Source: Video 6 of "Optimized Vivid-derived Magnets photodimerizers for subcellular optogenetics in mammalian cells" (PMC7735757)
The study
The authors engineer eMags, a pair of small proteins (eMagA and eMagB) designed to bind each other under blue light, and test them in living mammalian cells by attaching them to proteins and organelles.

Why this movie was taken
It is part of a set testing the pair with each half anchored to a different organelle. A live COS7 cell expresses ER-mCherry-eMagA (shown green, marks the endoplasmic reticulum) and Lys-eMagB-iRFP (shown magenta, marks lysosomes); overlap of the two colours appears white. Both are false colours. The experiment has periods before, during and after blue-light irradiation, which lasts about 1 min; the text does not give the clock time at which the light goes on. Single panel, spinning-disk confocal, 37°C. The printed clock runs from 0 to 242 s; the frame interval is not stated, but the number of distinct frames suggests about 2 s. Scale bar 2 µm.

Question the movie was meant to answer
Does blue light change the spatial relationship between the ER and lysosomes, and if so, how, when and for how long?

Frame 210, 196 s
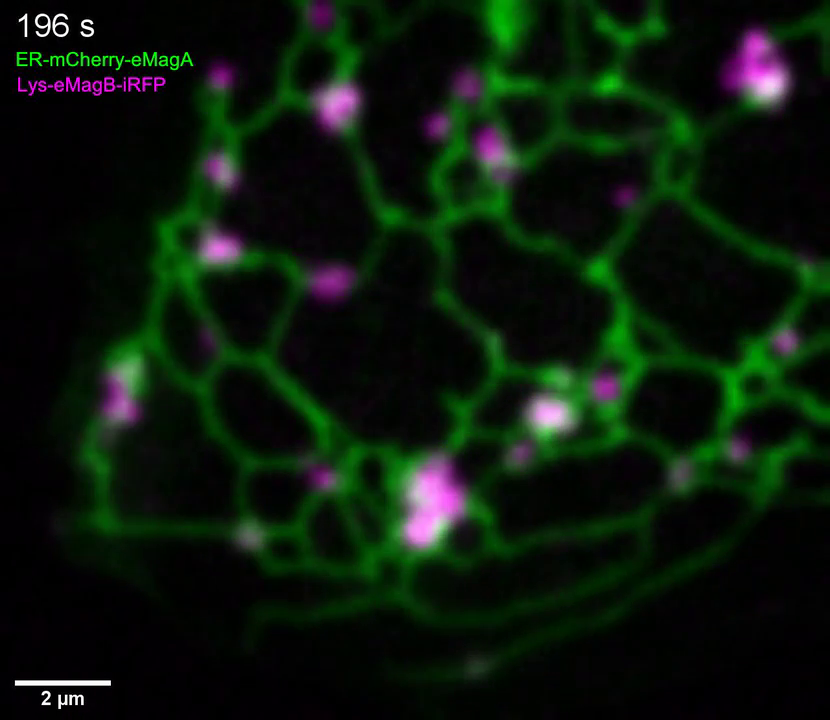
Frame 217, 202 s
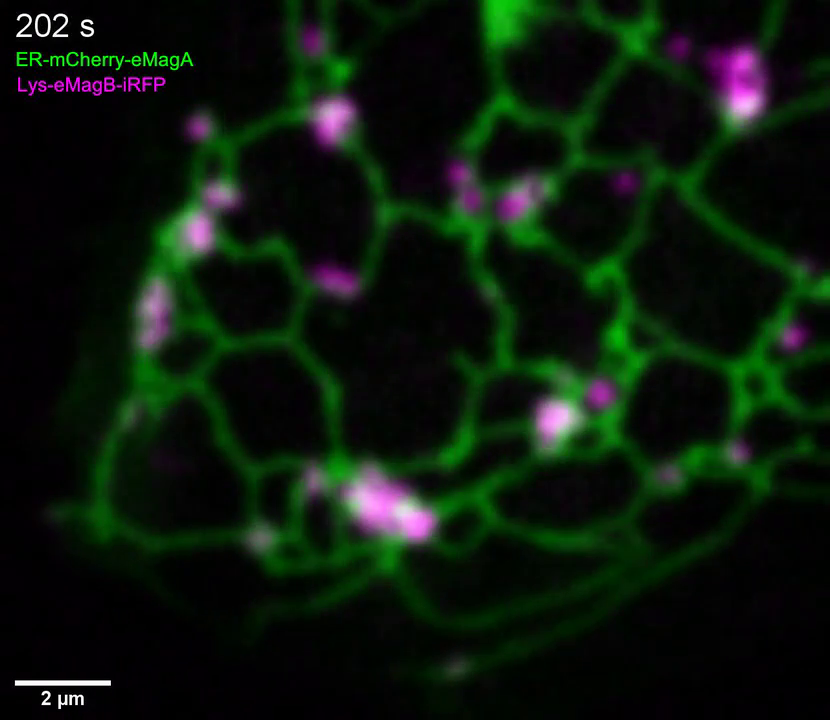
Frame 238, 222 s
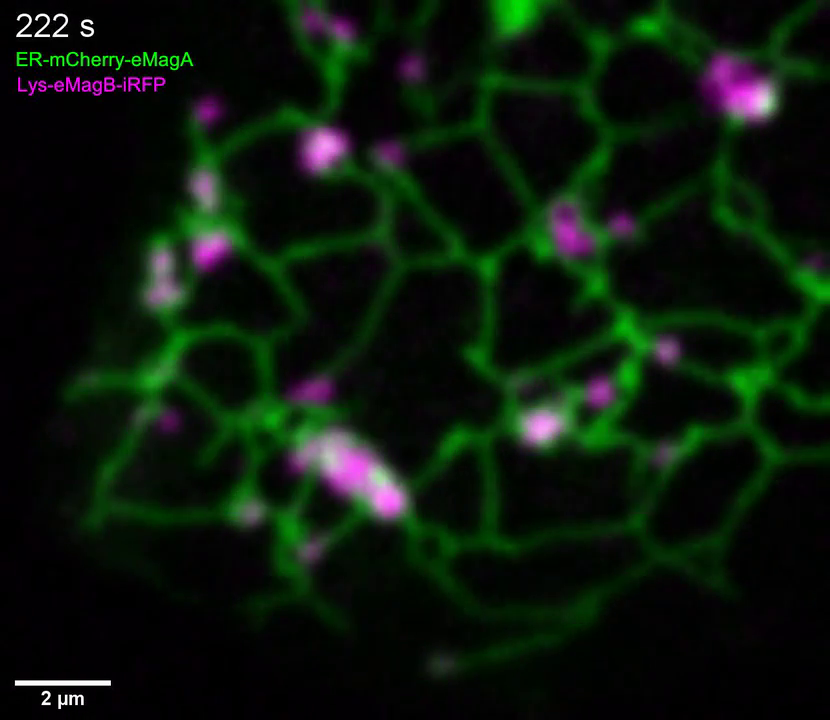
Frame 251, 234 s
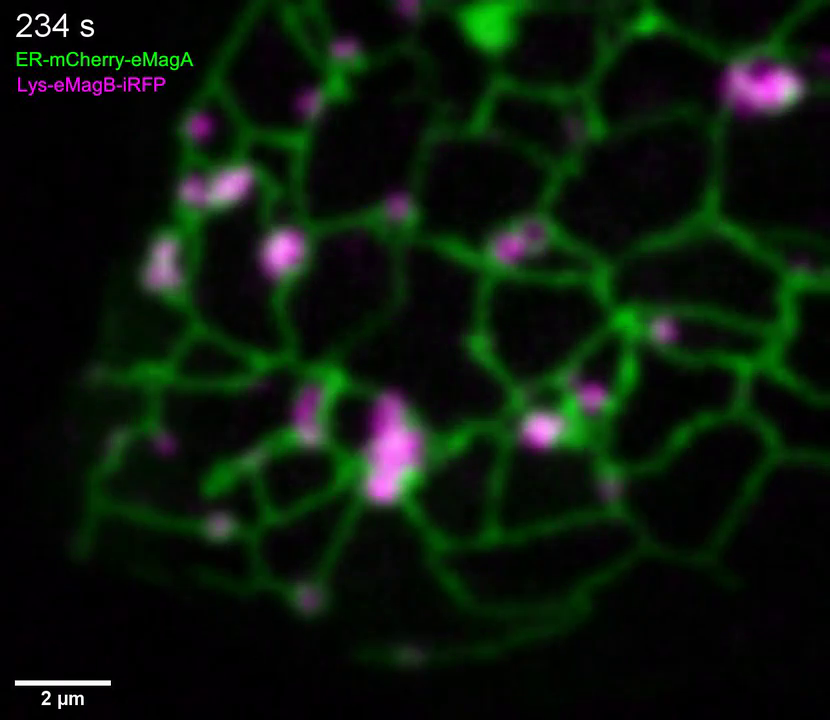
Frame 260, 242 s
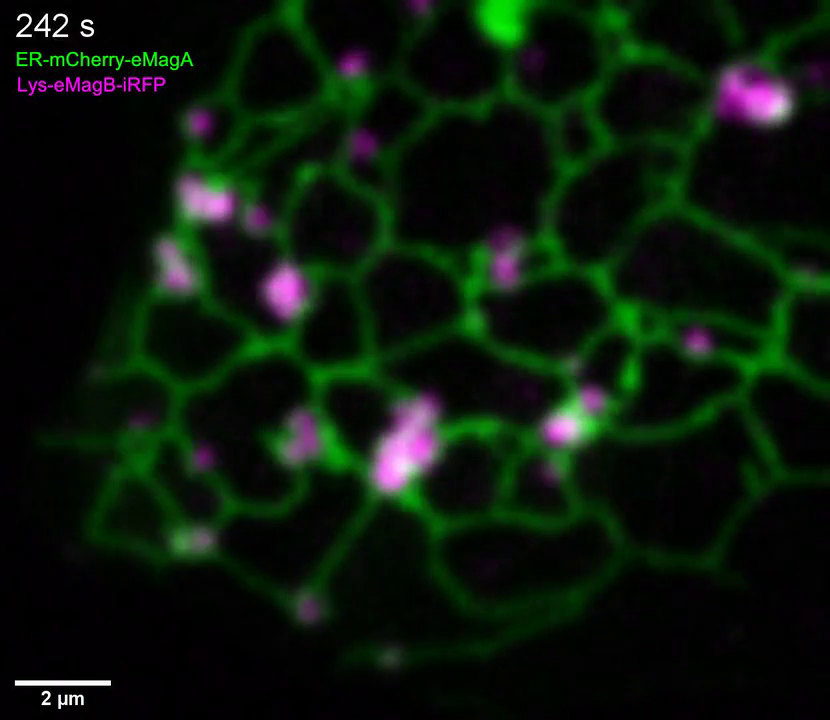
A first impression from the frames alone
An ER-poor lysosome runs across a polygon with a new ER tubule at its trailing end, and the strand outlives the visit. Seen: an elongated, ER-poor lysosome near the upper junction at 208 s runs toward the lower cluster. A thin tubule joins the junction to its trailing end at 214 s and lengthens through 220-222 s. The strand still spans the polygon at 234 s after the lysosome has left its tip. Light had been off for about 90 s, so no fresh eMag binding is needed. Known: ER tubules can hitchhike on motile endolysosomes. Inference: one small contact is enough to pull a tubule, and fusion at the far end then makes the link permanent, so lysosome traffic would add network edges.

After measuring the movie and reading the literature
Moving lysosome trails a lasting new ER strand
In one event in one cell, a new thread of endoplasmic reticulum lengthened behind a running lysosome, joined the network at the far side and stayed after the lysosome moved 1-2 µm away; this fits a behaviour already known as ER hitchhiking.

What could not be tested comes first. No faster imaging, no lysosome immobilisation, no tether loss and no eMag-free cell is available, and none of the four other movies opened shows ER with lysosomes. A movie-wide test of whether new ER follows lysosome paths failed to detect the event it should have found. The result is therefore one clear event in one cell.

That event is real. A small, ER-poor lysosome first runs along an existing ER edge, pauses by a bright ER node at 208-210 s, turns, and makes its fastest step at 212-214 s, about 0.86 µm/s. The neighbouring gap in the network is dark at 208-210 s. At 212 s a faint strand already links node and lysosome. It lengthens from 1.3 to 3.2 µm by 218 s, dips to 2.95 µm at 220 s and reaches 3.7 µm at 224 s, with no resolvable break and about half the brightness of ordinary tubules. Near 230 s its tip reaches ER on the far side. At 234 s it ends in a junction about 1 µm from the lysosome, and it is still present at 242 s.

The best explanation is ER hitchhiking followed by fusion. Joint extension, a common turn and common slowing favour coupling between tip and lysosome. The force, the tether and membrane fusion are inferred. Low ER signal at the lysosome centre at 218-220 s means that the tip may lie just behind it, and separate movement on one microtubule is not excluded.

Two of the first reader's inferences go too far. The engineered tether is not ruled out: light had been off for 90 s, and small lysosomes were back near baseline, but ER signal over all lysosome area was still 1.3-1.4 against about 1.0 before light. The claim that lysosome traffic adds edges is unsupported: 10 of 47 steps into ER-poor space were followed by ER (6.9% in controls) while 18 of 47 were followed by almost none, in a test that is invalid either way. By eye, one other run had a trailing strand, without clear persistence, and two others were not clean repeats.

The source paper plots overlap only. Figure 3B shows this cell without marking the event, and Figure 3E shows lysosomes drawing out mitochondrial tubules. The process is known: an opened paper reports ER hitchhiking on motile lysosomes, and a COS7 network paper lists attachment to lysosomes as a route of tubule growth. The likely closest study could not be opened. Only the details of one example remain new.

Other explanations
1. Residual eMag tether contributes (about 35%). For: published decay tau 35.9 s leaves about 8% of the induced overlap after 90 s (inference); ER signal over all lysosome area is still 1.31-1.41 of the ER mean at 204-240 s vs 0.97-1.11 before light. Against: small lysosomes are back at baseline (0.73-0.90 vs 0.69-0.88), and this one is ER-poor. 'No fresh eMag binding is needed' is plausible; 'no eMag involvement' is not shown.
2. Tubule and lysosome move separately on the same microtubule (about 15%). For: 2 s sampling, diffraction, unknown channel timing, and low ER signal at the lysosome centre at 218-220 s. Against: no resolvable gap; both turn and slow together.
3. Growth on a microtubule plus end, or a tubule already there but out of focus (about 5%). Against: dark polygon before, and length grows with the lysosome.
4. File artefact (<2%). Repeated images were identified.
5. Lower end overlaps ER without fusing (about 25%). For: no lumenal marker, one focal plane. Against: junction geometry kept from 234 to 242 s.

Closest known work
Nearest opened: PMC8302662 reports ER hitchhiking on motile lysosomes in neurons and cites a requirement for Arl8b and SKIP. Same: ER drawn by a moving lysosome. Differs: neurons at the pre-axonal region; the passages read do not follow a persistent edge.
PMC11494354 (opened): COS7 ER network model stating, as cited background, that new tubules can grow by attachment to motile endosomes, lysosomes and mitochondria. Same process and cell type; not measured there in the passages read.
PMC7744115 (Lu 2020; not in the open collection): by title and by its citation in a check probably the closest; content not read. PMC3608491 (Friedman 2013; not available).
PMC7735757 (source, opened): mitochondrial tubule drawn by a lysosome under light; different organelle. PMC7090928 (abstract only): microtubule-tip growth, rival 3.
Left as new: only the details of one example, that is its timing 90 s after light and the strand's 8-12 s survival after separation. Neither is shown to be a new phenomenon.

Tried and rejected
Movie-wide scoring against rotated paths, twice: fails its positive control (known event 0.0, 0.45, 0.69), may include wrong links between neighbouring lysosomes, and lysosomes start on or near ER more often than controls (path cover before the step 0.72 vs 0.57), so neither its excess nor its many negatives are used. Before/after-light comparison: too few steps (11, 6, 30). Automatic tip position ('tip50'): not informative. Track before 202 s and after 222 s: jumps to other objects, discarded. Candidate repeats by eye: 160-162 s (frames 172-174) has a trailing strand without clear persistence; a small lysosome at 222-236 s crosses no gap; a pre-light case at 20-34 s moves among existing ER and is not a clean repeat. Searches did not return the original hitchhiking papers.

